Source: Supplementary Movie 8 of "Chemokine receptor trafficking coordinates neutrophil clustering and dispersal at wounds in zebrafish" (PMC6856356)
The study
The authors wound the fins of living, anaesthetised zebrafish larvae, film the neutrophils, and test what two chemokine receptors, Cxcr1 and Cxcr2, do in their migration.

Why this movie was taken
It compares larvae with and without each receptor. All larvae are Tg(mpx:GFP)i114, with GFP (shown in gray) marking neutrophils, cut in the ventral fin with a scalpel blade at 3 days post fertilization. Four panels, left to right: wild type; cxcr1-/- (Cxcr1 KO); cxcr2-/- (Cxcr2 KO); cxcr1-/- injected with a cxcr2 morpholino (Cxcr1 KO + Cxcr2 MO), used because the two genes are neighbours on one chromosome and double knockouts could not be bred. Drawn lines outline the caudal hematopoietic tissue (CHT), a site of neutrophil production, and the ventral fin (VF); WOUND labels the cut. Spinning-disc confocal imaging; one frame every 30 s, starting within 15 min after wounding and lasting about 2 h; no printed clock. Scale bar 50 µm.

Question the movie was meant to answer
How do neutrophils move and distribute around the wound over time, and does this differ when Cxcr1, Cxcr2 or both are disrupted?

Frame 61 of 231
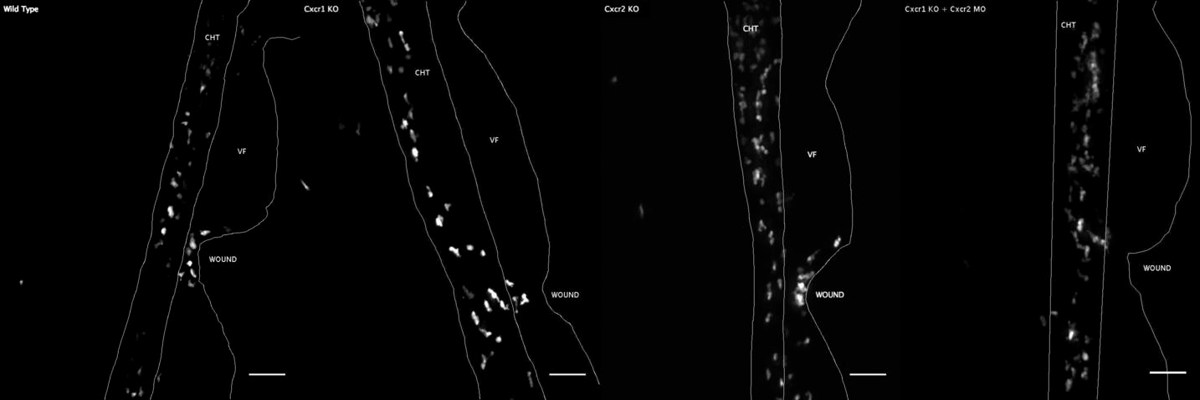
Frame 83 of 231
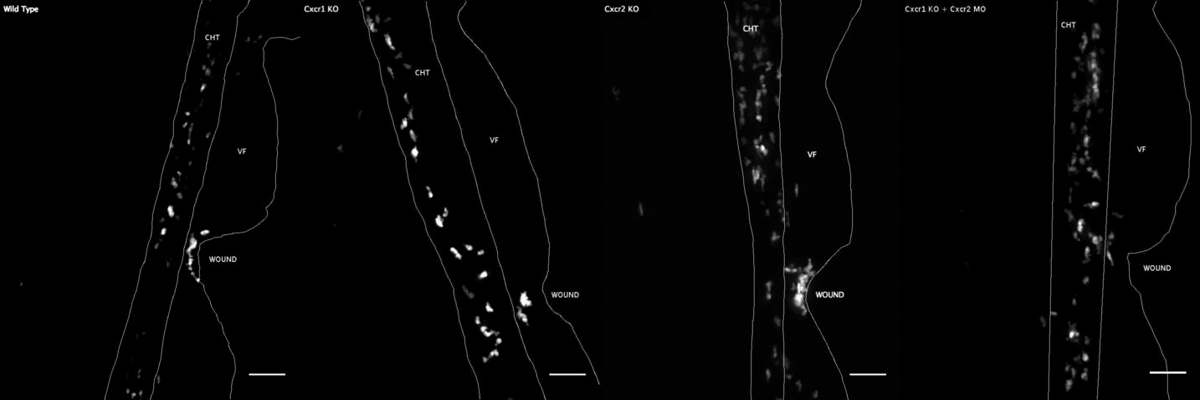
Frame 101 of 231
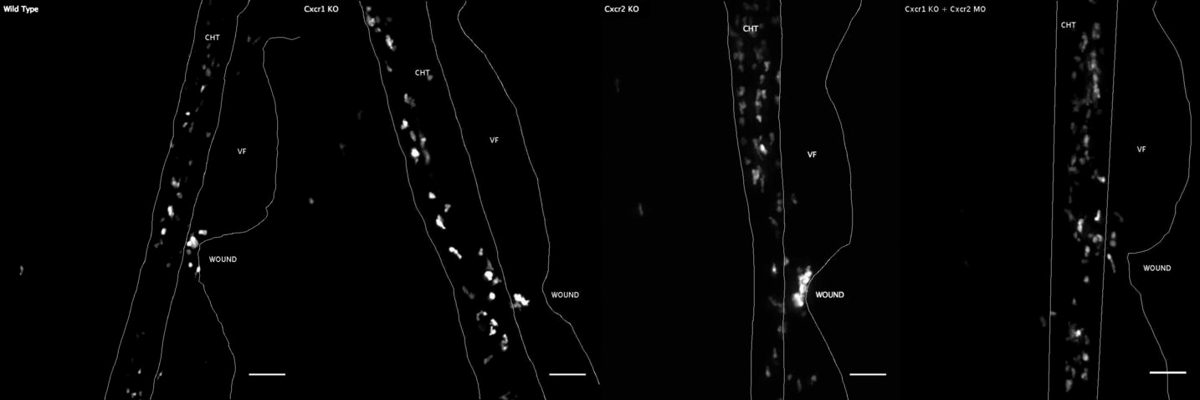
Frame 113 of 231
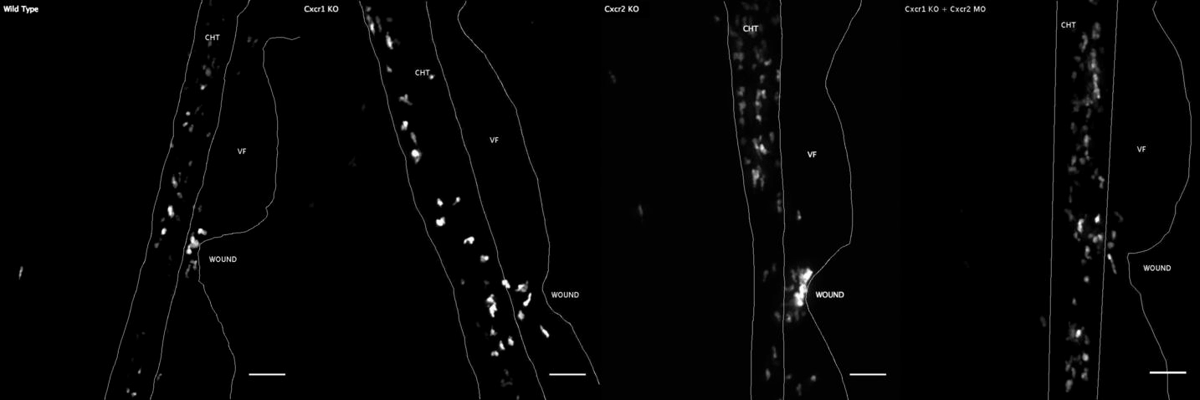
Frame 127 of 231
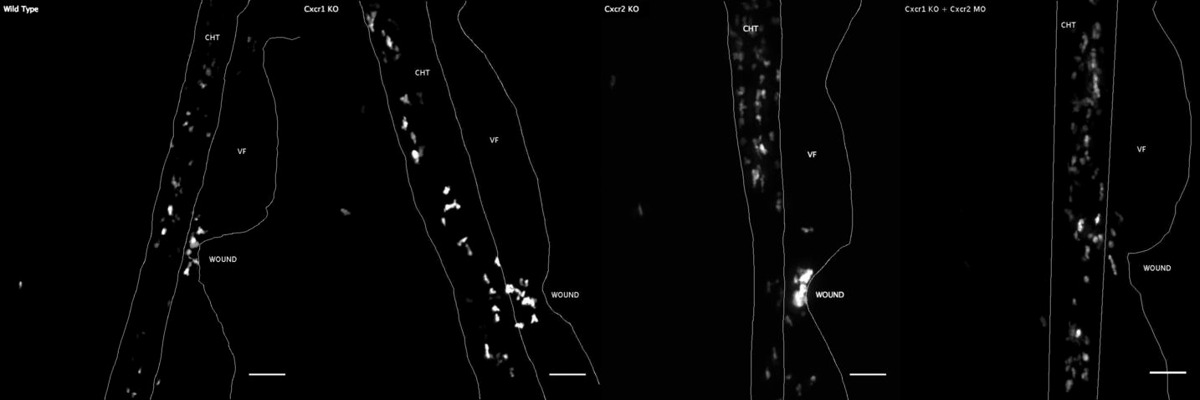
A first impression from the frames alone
Motility switches on progressively along the CHT, like an activation front moving away from the wound. Frames: neutrophils far from the cut hold almost fixed positions for a long time and then start to move, roughly in order of distance. Cells at wound level move from the start. The trio just beyond wound level is nearly unchanged until about frames 83-112. The next small group changes shape or moves at about frames 73-119. The bright cell farther along stays at one spot from frame 1 to about frame 132, then reshapes and shifts by frames 141-145. From the contact sheets this is roughly 150 µm in about 25-30 min, or about 5 µm/min, a coarse estimate from sampled frames. Established: wound cues can spread by diffusion, by relay between leukocytes or through blood. Inference: a slowly spreading or relayed signal wakes resident neutrophils without Cxcr1. The notes record mobilisation reaching farther along but not its ordered onset.

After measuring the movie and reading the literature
Late neutrophil wake-up, but no clear wave
In one wounded zebrafish larva lacking Cxcr1, many resident neutrophils sat still for up to an hour before moving, but the cell-by-cell test does not show a wave spreading from the wound, and 5 of the 7 farthest tracked cells moved early.

After a cut, neutrophils leave the caudal hematopoietic tissue. The first reader proposed that, without Cxcr1, a wake-up signal moves along this tissue away from the wound. The deciding test is onset against distance for each cell, and it does not support a front.

The late start is real. Many cells hold position for up to 70 minutes and then move. The bright cell 235 µm from wound level moves at frame 140-142, as described. Averaged in 60 µm zones, motion reaches half its maximum at frames 63, 106, 111, 134, 134 and 151 from wound level to 360 µm.

Cell by cell, the order weakens. Displacement tracking gives rho 0.44, p 0.13 for 13 cells within 300 µm, 0.28, p 0.40 for 11 cells once wound-level cells are left out, and 0.11 for all 20 cells toward the top. Of 7 cells beyond 300 µm, which a front should reach last, 5 move by frame 83. Of 4 cells at 230-290 µm, 3 are late. The 10 cells at 20-180 µm show no order among themselves. Pooling all distances on both sides gives p 0.036 only when lost tracks count as moved. A loose trend within 300 µm remains possible.

It is not specific to Cxcr1 loss. In the Cxcr2 KO and double-deficient panels distance matters more (rho 0.77 and 0.52 within 300 µm), largely because far cells never move. The paper already plots speed falling with distance in these larvae. Wild type shows no order. In Movie 2, 1 of 2 larvae is ordered; in Movie 12, 0 of 3 over all cells.

One feature the first reader did not list: streaks of passing cells occur in 2 of 84 frames before frame 86 and 36 of 145 after, and are rare in other panels. I infer blood-borne neutrophils. Wound-level cells and 5 of 7 far cells move before them, so they cannot explain every start; cause or effect is untested. Late travel by blood after severe injury is known.

I favour patchy mobilisation in one larva, about 50%; a travelling signal gets about 10%. Light activation is not excluded: Supplementary Fig. 8 shows unwounded larvae only as stills. The paper gives no onset times. Scoring onset and blood flow in its 17 cxcr1-/- recordings, with unwounded larvae under the same light, would settle it.

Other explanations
1. Loose distance-graded response to a growing, static gradient: about 20%. For: positive rho within 300 µm; internalization of Cxcr1 falls over 50-200 µm (Fig. 2f); Cxcr2 KO movement stops near 190 µm. Against: early cells beyond 300 µm in the Cxcr1 KO.

2. Travelling or relayed signal: about 10%. For: zonal order. Against: the per-cell tests above; wild type unordered. The post hoc fit of 8.7 µm/min needs two discordant cells and all cells beyond 300 µm removed; it is below the ~1 µm/s quoted for relays.

3. Blood flow or blood-borne cells waking residents: about 10%. For: streak timing, streaks beside the groups at frames 99, 105, 117, 129. Against: wound-level cells and 5 of 7 far cells move before frame 86; the 235-280 µm cells wait until about 140. Streaks may be an effect.

4. Light activation or imaging artefact: about 10%. Light cannot be excluded, no unwounded time-lapse. Drift about 2 px; other panels do not change together.

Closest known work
Nearest, opened in passages: PMC7372224: same ventral fin/CHT model; laser wounds give a tissue-wide calcium wave gone within 30 s and a synchronous wave of directed motion peaking at 15 min; weaker after mechanical wounds. Left as new: only that many Cxcr1 KO CHT cells in one larva wake late and in patches.
PMC5470028 (passages): after severe, not mild, damage neutrophils first travel in tissue and later in blood; Cxcl8b/Cxcr2 controls entry to blood. Same: late streaks if these are blood-borne. Differs: no resident wake-up order.
PMC7781602 (passages): relay-wave theory, ~1 µm/s; much faster.
PMC10393954 (passages): LTB4 production starting in foci and spreading, in culture; no CHT order in what I read.
Listed only, not opened: PMC7604347, PMC10427629, PMC7917198, PMC3413999.

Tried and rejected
Onsets from checks (outlines counted as cells) and a check (over-masked because of dimmed frame 9) were discarded for the Cxcr1 KO. The first zonal run had the outline mask wrong and is not relied on. Smooth front of 8.7 µm/min: rejected as post hoc. Three clean steps: weakened, since by displacement only 5 of 10 cells at 20-180 µm start in frames 94-116, 6 counting one lost track. Movie 12 absolute distances discarded (scale bar misread); its rank correlations are kept. Drift, and a display or global event, rejected as main cause.

